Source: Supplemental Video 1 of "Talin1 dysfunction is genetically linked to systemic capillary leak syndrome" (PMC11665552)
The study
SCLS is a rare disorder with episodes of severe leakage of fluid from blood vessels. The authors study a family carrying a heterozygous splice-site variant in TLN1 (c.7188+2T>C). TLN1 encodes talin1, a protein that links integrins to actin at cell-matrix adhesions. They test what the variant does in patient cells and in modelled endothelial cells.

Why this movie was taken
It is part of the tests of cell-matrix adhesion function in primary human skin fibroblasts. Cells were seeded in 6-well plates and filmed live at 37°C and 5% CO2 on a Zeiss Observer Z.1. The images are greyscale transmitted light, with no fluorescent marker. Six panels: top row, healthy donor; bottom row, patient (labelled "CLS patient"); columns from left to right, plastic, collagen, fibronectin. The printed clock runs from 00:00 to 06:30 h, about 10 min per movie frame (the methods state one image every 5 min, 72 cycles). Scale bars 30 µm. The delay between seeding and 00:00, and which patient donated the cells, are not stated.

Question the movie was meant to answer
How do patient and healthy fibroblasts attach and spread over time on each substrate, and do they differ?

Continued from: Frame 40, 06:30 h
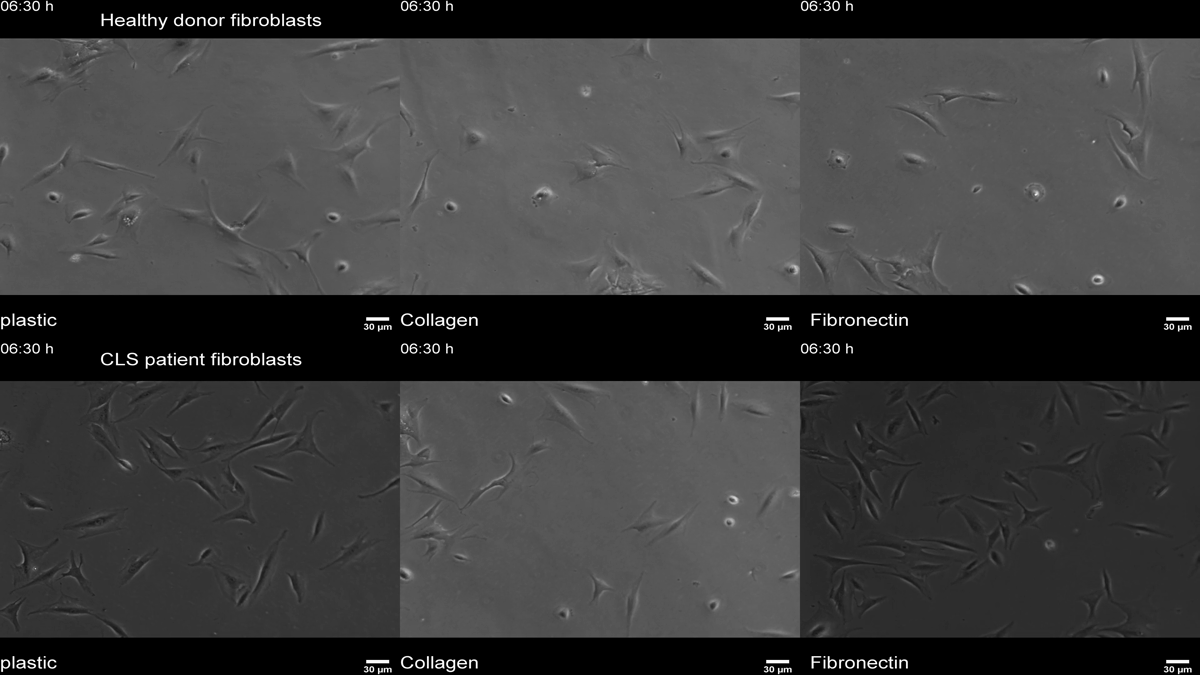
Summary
Fibroblasts spread when integrins grip the substrate and actin polymerisation pushes the edge outward; talin couples the two and is needed above all to keep the spread shape [PMC2958305]. Myosin II then probably pulls against maturing adhesions, leaving pointed ends with curved edges between them. At 00:00 attachment had already begun: most cells were compact and some had thin skirts. By 00:50 some flattened into discs while others elongated. By 01:40 spindles and polygons were common, especially in patient cells on plastic and fibronectin, and a few cells of both donors had lost an early disc or skirt. Between 02:30 and 04:10 late cells joined, including patient cells on all three surfaces, and cells that had rounded up began to spread again. From 04:10 to 06:30 most cells kept their place while exchanging extensions, and stragglers of both donors flattened. Round cells that stayed put persisted in both donors, while others drifted rapidly, probably in medium flow. Talin, integrins and forces were not imaged, so these mechanisms rest on other work.

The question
The movie answers this partly. Both donors' cells attach, flatten and polarise on all three substrates (00:00, 01:40, 03:20), and most spread patient cells keep their hold to 06:30. No gross patient defect shows. Bright, rounded profiles fall by half within about 00:20–01:00 in the patient fields and about 00:50–02:20 in the healthy fields, with healthy cells on fibronectin taking about two hours. Patient cells are thus not slower here. Unknown seeding delay, different cell density and field brightness, and one field per condition prevent reading this as a talin1 effect. On collagen, both donors include slow or unspread cells. Talin2, which human foreskin fibroblasts also make [PMC2958305], and the normal allele could hide a defect. Small kinetic differences, adhesion strength and force transmission remain untested.

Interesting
1. Stationary round cells persist for hours beside spread neighbours, including the patient pair on collagen and several healthy cells on fibronectin. Some do spread late, such as a patient cell on fibronectin that throws out a circular lamella at 03:10 and flattens its body only an hour later. Attachment and spreading may need different amounts of integrin-talin engagement, or the cells that never spread may be damaged. The persistence is clear, the cause uncertain. Viability dyes, integrin staining and gentle shear could separate these.

2. Coatings give no obvious advantage over plastic: healthy cells polarise there by 01:40, while many on fibronectin remain compact. Adsorbed serum proteins or secreted matrix could mask the coating, or coating quality could vary. Confidence is low. Serum-free repeats with blocked plastic, measured coating density and integrin-blocking antibodies would test it.

3. Early spreading can reverse, and the reversal is itself temporary. At least five cells lose a disc or skirt over about 10–50 minutes (two healthy on plastic, one healthy on fibronectin, one patient on plastic, one patient on collagen), some leaving retraction fibres, and all five elongate or spread again later, mostly as pointed shapes. Talin1-depleted endothelial cells fail to stay spread [PMC2958305], so this is where a talin1 defect might show, but the few cases give no patient excess. Contraction outrunning adhesion reinforcement is a guess; stress is possible. Paxillin imaging, traction microscopy and partial myosin inhibition, with reversal rates counted at matched densities, would test it.

